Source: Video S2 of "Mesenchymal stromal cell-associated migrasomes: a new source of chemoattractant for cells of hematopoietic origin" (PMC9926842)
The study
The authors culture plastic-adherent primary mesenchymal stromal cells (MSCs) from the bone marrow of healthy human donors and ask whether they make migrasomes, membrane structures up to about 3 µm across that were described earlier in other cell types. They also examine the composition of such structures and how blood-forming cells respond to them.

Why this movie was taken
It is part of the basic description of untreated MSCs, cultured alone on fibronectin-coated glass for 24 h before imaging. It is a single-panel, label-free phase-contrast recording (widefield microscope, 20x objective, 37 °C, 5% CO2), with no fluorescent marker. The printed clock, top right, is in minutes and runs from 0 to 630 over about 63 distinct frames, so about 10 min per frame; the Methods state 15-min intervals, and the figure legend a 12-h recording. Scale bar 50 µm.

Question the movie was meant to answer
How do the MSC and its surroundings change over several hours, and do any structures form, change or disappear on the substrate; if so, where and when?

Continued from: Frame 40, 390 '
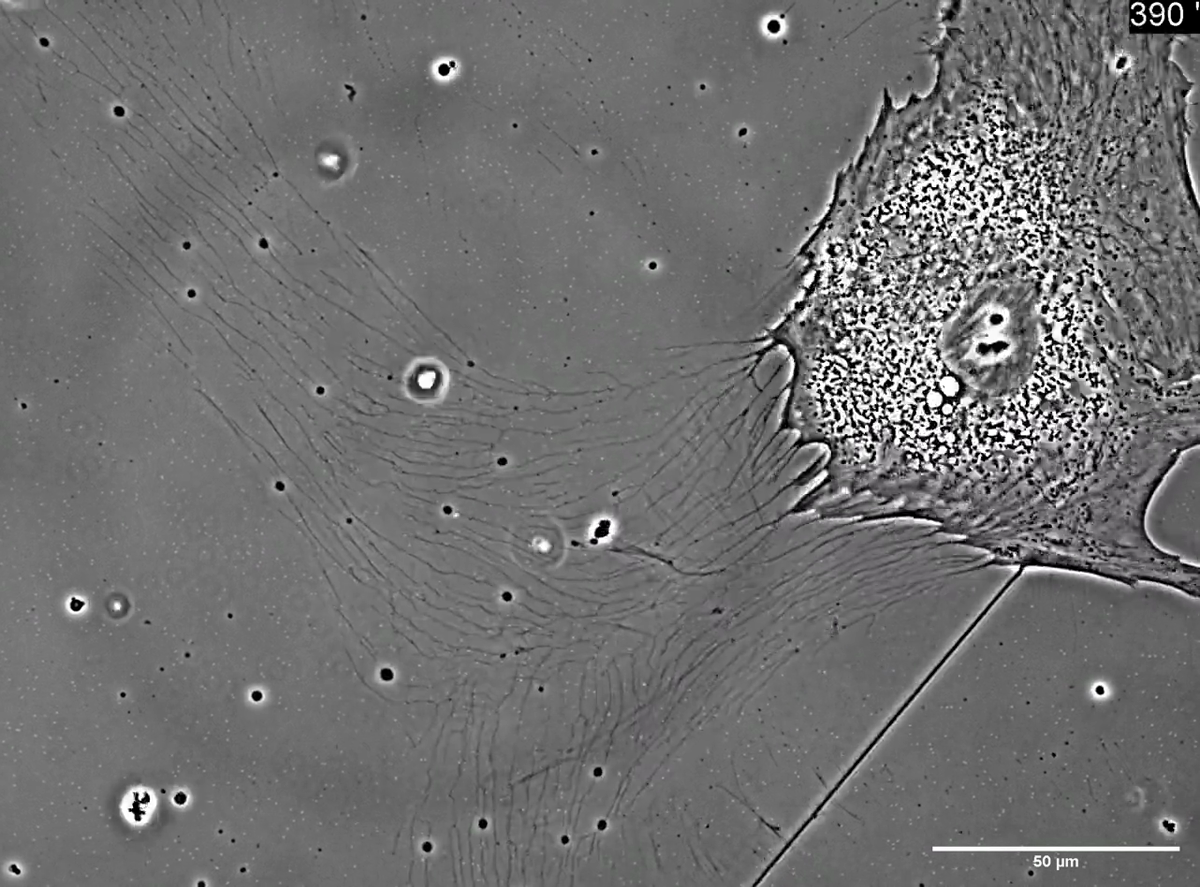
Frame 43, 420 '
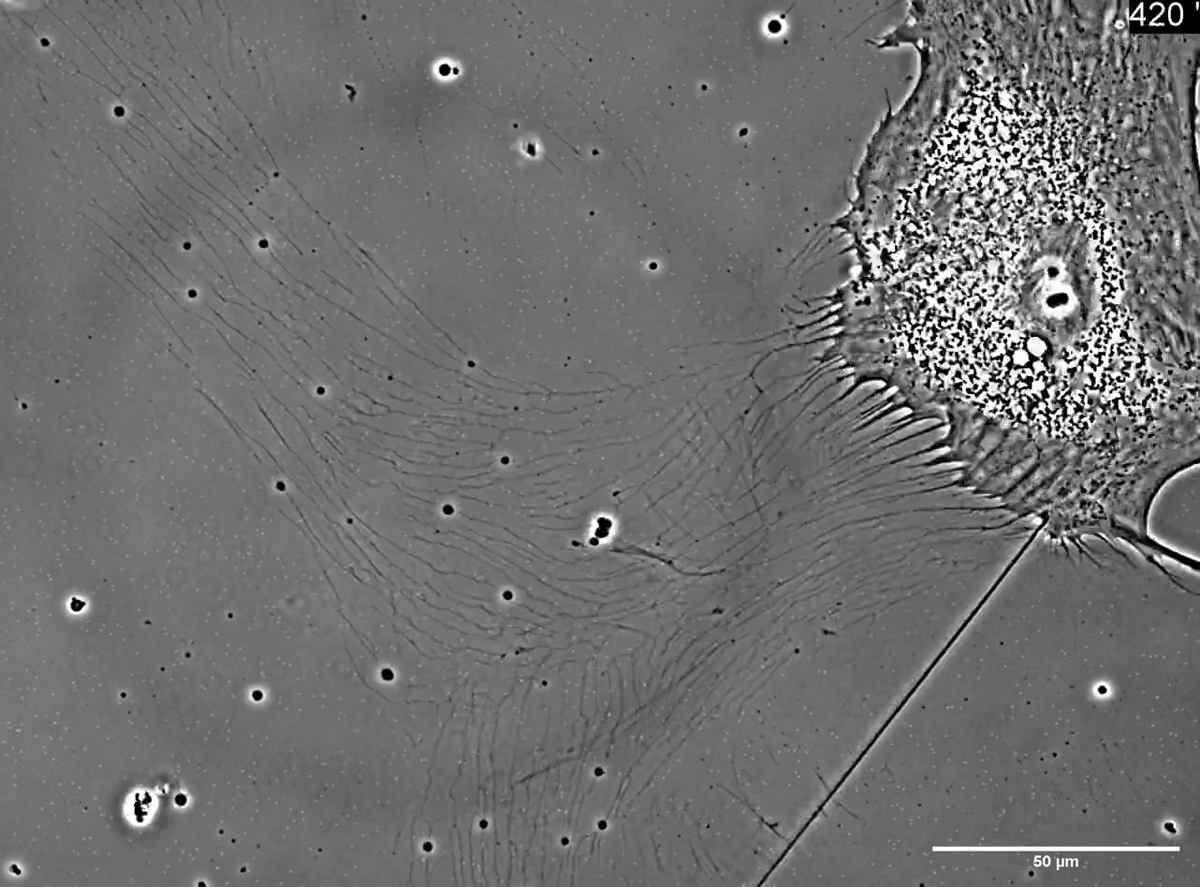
The stromal cell makes a large, delayed rear release that swings its body toward the upper lamella. Its nucleus creeps about 3 µm per 10 min until 410 min, then jumps about 10 µm and narrows by 420 min. The rear corner starts dissolving into spikes by 410 min and has withdrawn roughly 25 µm by 420 min. Probably myosin tension built against the arcs' adhesions until many yielded in succession.

The receding edge becomes a dense comb whose roots continue into dark cytoplasmic ribs, plausibly stress fibres or folds ending at adhesions. New retraction fibres fill the vacated strip and cross in two orientations, recording the change in pull direction. Some look bent, perhaps slack after release, and none carries a swelling so soon after being drawn.

The cord's base swings sideways, then forward, while the cord stays straight. The lower arm thins to a strand and the upper flank draws into a concave arc, so retraction is not confined to the rear.

Most migrasome-like bodies on the older fibres now hold their size near 1.7–2.5 µm, and one still widens, from 1.8 to 2.1 µm. The torn-off deposit stays put and widens slightly into two lobes.

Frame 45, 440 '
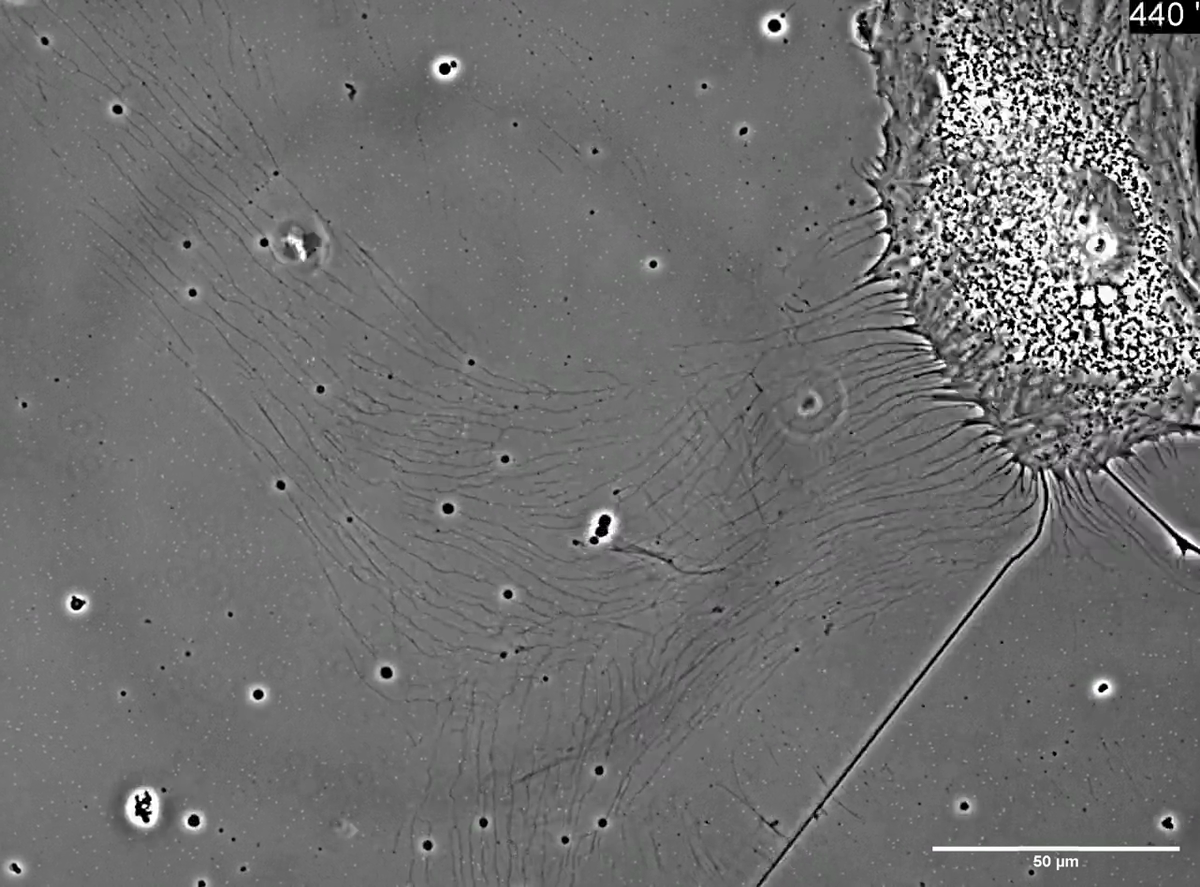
The stromal cell follows its large release with sustained withdrawal. The nucleus advances about 6–7 µm in each 10 min and the rear edge pulls in roughly 7–12 µm. At 430 min several rear spikes give way to a wide, smooth arc. By 440 min that edge again trails a dense comb of fibres, as expected when myosin tension breaks some adhesions and others become the new anchors.

Near the upper rear the cell uncovers ground that carried an older forked fibre and round dots. Short, curled pieces now lie there and the largest dot, about 2 µm wide, is gone. The cell has therefore disturbed or taken up old deposits while crossing them, though snapped new strands may add to the curls.

The cord bends where it nears the cell, while its outer part keeps its old line. It is therefore probably pinned to the substrate near the bend, which corrects my picture of a single distant anchor. The lower arm also collapses into a straight cord with a dark node, while part of the concave upper flank refills.

On a fibre left earlier beneath the body, a small knot swells from about 0.7 to 1.1 µm. The torn-off deposit keeps two lobes, and a new isolated dot on bare glass is probably settled debris.

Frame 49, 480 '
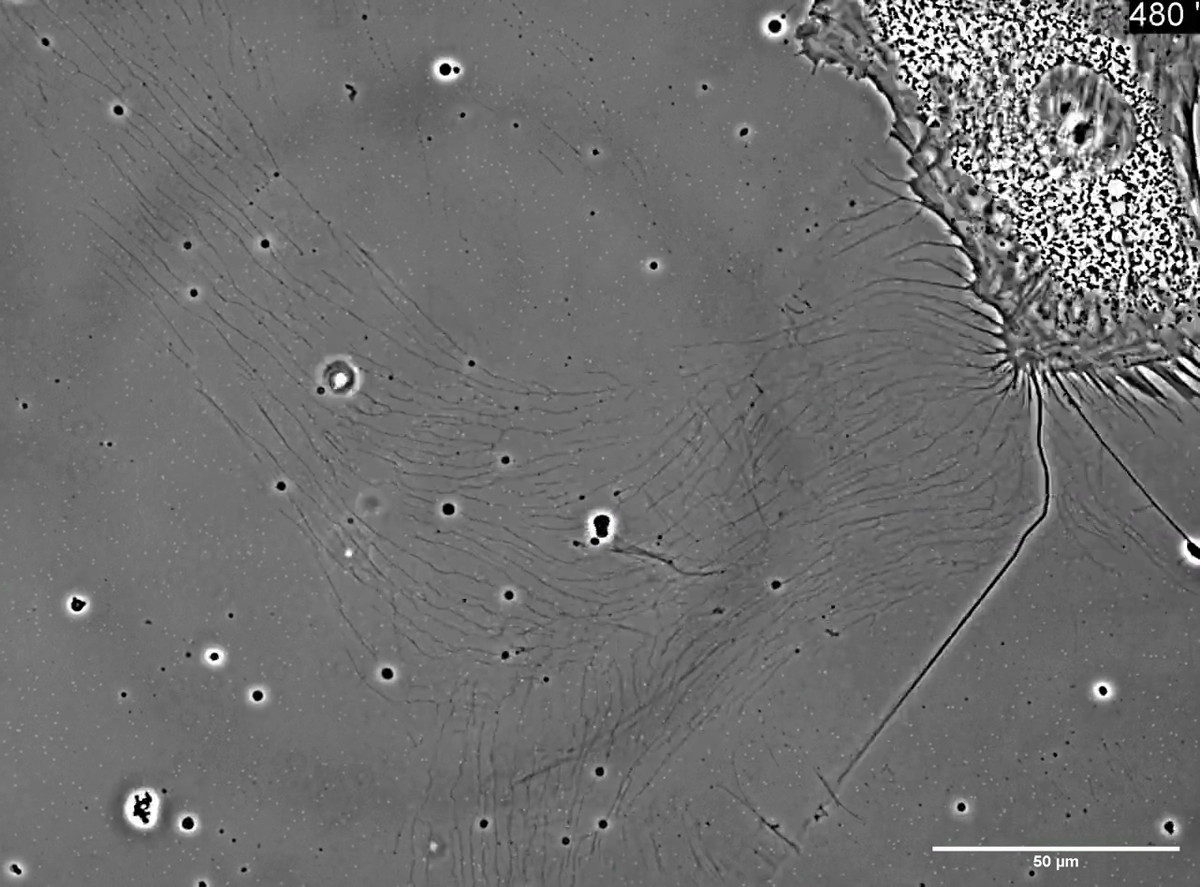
The stromal cell keeps hauling its body toward the upper lamella. Its nucleus advances about 24 µm in 40 min, nearly half of that after 470 min. The lower rear corner withdraws about 8 µm per 10 min, stalls around 470 min, then yields again, consistent with myosin tension rebuilding against holding adhesions. The upper lamella meanwhile spreads a ruffled lobe outward by about 10 µm.

The retraction fibres now sweep in arcs. Their outer parts stay put while their roots follow the moving edge, so they probably adhere along their length and record its path.

The long cord's far part disappears by 470 min, leaving a thin end and small residues at crossing fibres, so it has broken or detached there. Its bend barely shifts as the inner segment lengthens, supporting local pinning. The other cord's node rounds up, probably collecting arm cytoplasm.

The knot on a fibre end among the rear arcs grows in place from about 1.1 to 1.8 µm, as a migrasome should and a landing particle does not. Beside the old process path, a 2 µm body that had been dark since about 290 min turns bright and defocused by 460 min, so it is probably lifting off. The torn-off deposit swells slightly as its two lobes become more compact.

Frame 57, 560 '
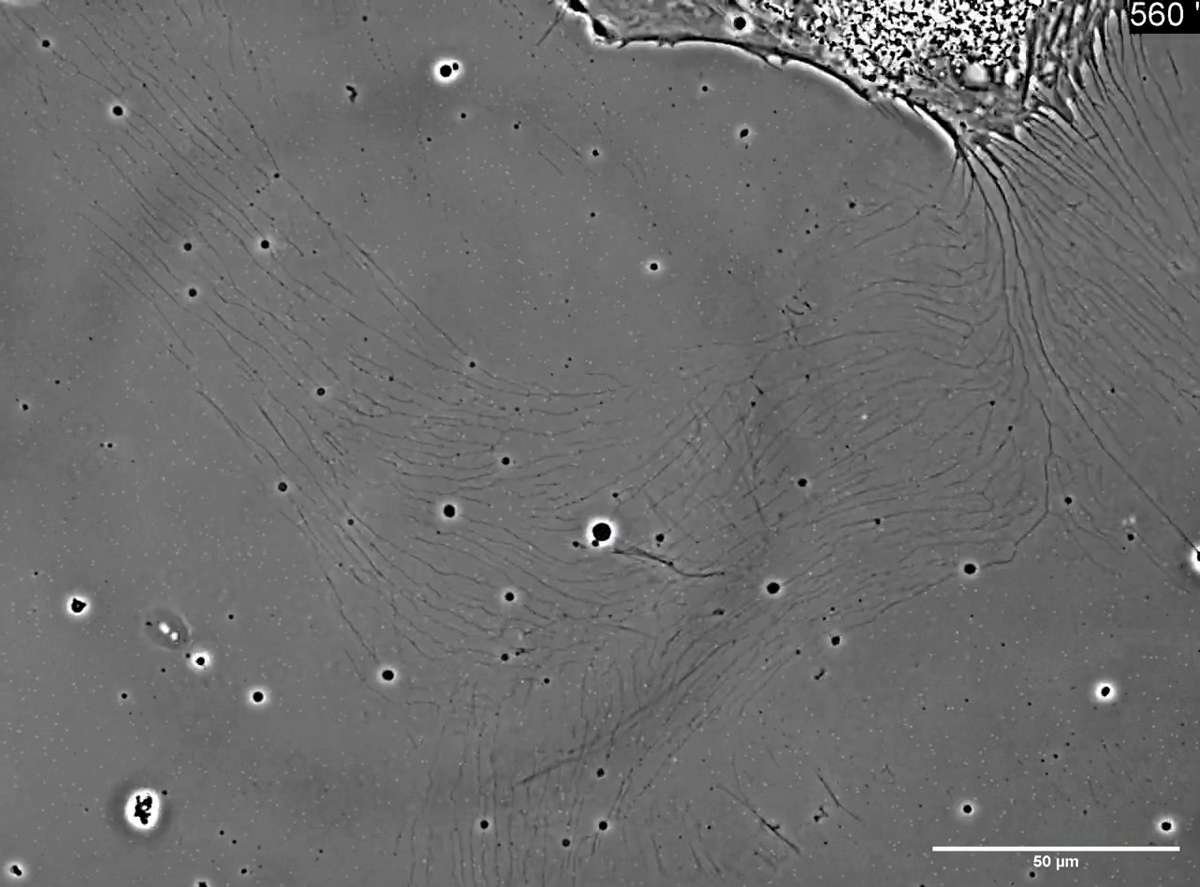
The stromal cell is crawling out of view behind its upper lamella. The nucleus moves about 23 µm in 40 min and is out of view by 550 min, while the rear corner withdraws about 45 µm over the whole interval. The lamella's edge reaches nearly 50 µm sideways, fastest between 490 and 510 min, and behind its tip the ruffled flank becomes a smooth, concave arc, as expected of an edge under contractile tension.

The opposite flank peels away and draws out a dense field of parallel retraction fibres. Older arcs stay in place. Both cords thin to nearly fibre calibre, probably as cytoplasm drains. One loses most of the segment beyond its bend by 520 min, and a body at the remnant end swells from about 1.3 to 2.2 µm while the bend holds.

Migrasome-like growth now follows the cell onto its newer trail. Eight bodies appear at junctions or ends of the younger fibres between 500 and 560 min, most widening to 1.1–1.8 µm. The lifted body beside the old process path is gone by 510 min. The torn-off deposit merges its lobes into one round body close to 4 µm across.

Most dots that lay ahead of the cell before it crossed are missing from the ground it uncovers, so it probably swept up or ingested them.

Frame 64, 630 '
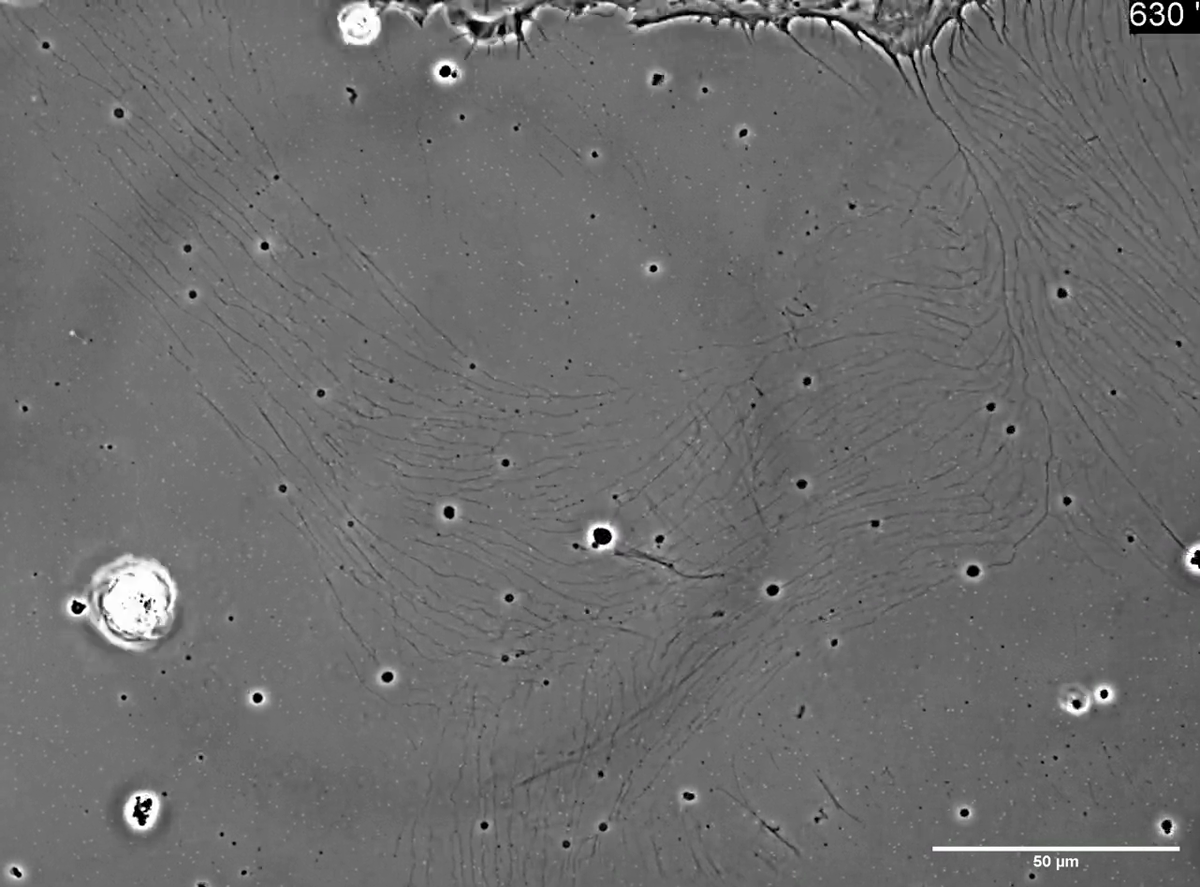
The stromal cell keeps crawling out of view, now more slowly. Its rear corner withdraws about 22 µm in 70 min, and the granule-rich body is nearly gone by 620 min. The smooth arc breaks into a spiky edge by 600 min, probably as contracting membrane separates between surviving adhesions. A spiky, lobed margin enters further along by 620–630 min; it may belong to this cell or a neighbour.

The cord kinks where the old rear corner stood and extends to the new one, so it is now probably pinned there as well. The far bend and remnant end hold position. Most older fibres persist in their arcs, leaving a stable record of the path.

The youngest migrasome-like bodies keep growing without the cell: four widen from about 0.9–1.3 to 1.7–1.8 µm, and one new body on fibres of the last-peeled flank goes from about 1.2 to 2.1 µm between 590 and 630 min. A few of the oldest shrink slightly, perhaps losing volume. Particles also settle during heavy drift, but on bare glass and at full size. A rounded, nonadherent body about 18 µm wide, probably a floating cell, also passes.

The cell leaves a trail of fibres carrying about 30 such bodies and one torn-off deposit. Their growth in place makes migrasomes the likely identity, although no marker confirms it.

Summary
The MSC crawls by spreading an actin-rich lamella while myosin probably hauls the body from behind. At 0 min it is elongated, with a process still extended. By 230 min that process has collapsed into a taut cord and the cell has become a compact, granule-packed body behind a ruffled front. The rear follows in steps: adhesions hold, then several give way together, most clearly at 280–300 and 410–420 min. From about 370–390 min the cell turns toward its upper lamella. The nucleus is out of view by 550 min, and by 630 min only a spiky margin remains, some of it possibly a neighbour's.

At each withdrawal, edge membrane is drawn out between pinned points and the edge. This leaves parallel retraction fibres that mostly persist for hours and bend or cross where the pull changed direction. From about 180 min, round dark bodies swell on these fibres, first on the oldest and later on the younger ones. At 300–340 min a lagging rear corner also tears off as a lasting cytoplasmic deposit.

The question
The movie answers most of it. Retraction fibres form behind the moving rear and flanks, and their outer parts stay in place. About 30 bodies then grow in place on fibre forks, bends or ends, typically 30–150 min after the cell uncovers the site. Many rise from a bare or barely thickened fibre to 1.3–2.6 µm within 20–60 min, some more slowly, and then hold their size. Particles that settle on never-crossed glass appear at full size within one frame, so settling alone does not explain the growth. The study's own recording of migrasome production by an MSC shows the same pattern, and forks and tips are where migrasomes form in other cells [PMC11473597]. These bodies are therefore probably migrasomes, though there is no marker here. Two lift above focus, at 340 and 460 min, and are gone by 380 and 510 min. Most others remain at 630 min.

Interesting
1. Migrasome-like bodies grow after the cell has moved on, with very different delays on neighbouring fibres. Growth may depend on slow local recruitment at forks, as proposed for tetraspanin-4 in other cells [PMC9950420], or on tension falling when a fibre slackens. Confidence in the growth is high, in the cause low. A tetraspanin-4 reporter imaged every minute, with fibres cut by laser, would separate these.

2. The torn-off corner recoils to about 3 µm equivalent width at 370 min, becomes two-lobed, then rounds up near 4 µm by about 530 min. A cytoplasmic scrap may thus swell without its cell. Confidence in the change is high, in its contents low. Labelled membrane, cytosol and organelles would show what it holds.

3. The crossing cell clears old deposits. Of 56 dots ahead of it, 12 are still detected after it passes, against all 18 on uncrossed glass, whereas a long curved fibre present at 0 min survives. The cell may ingest old migrasomes or only scrape them off. Confidence in the loss is high, in uptake low. Prelabelled deposits followed into the crossing cell would test this.

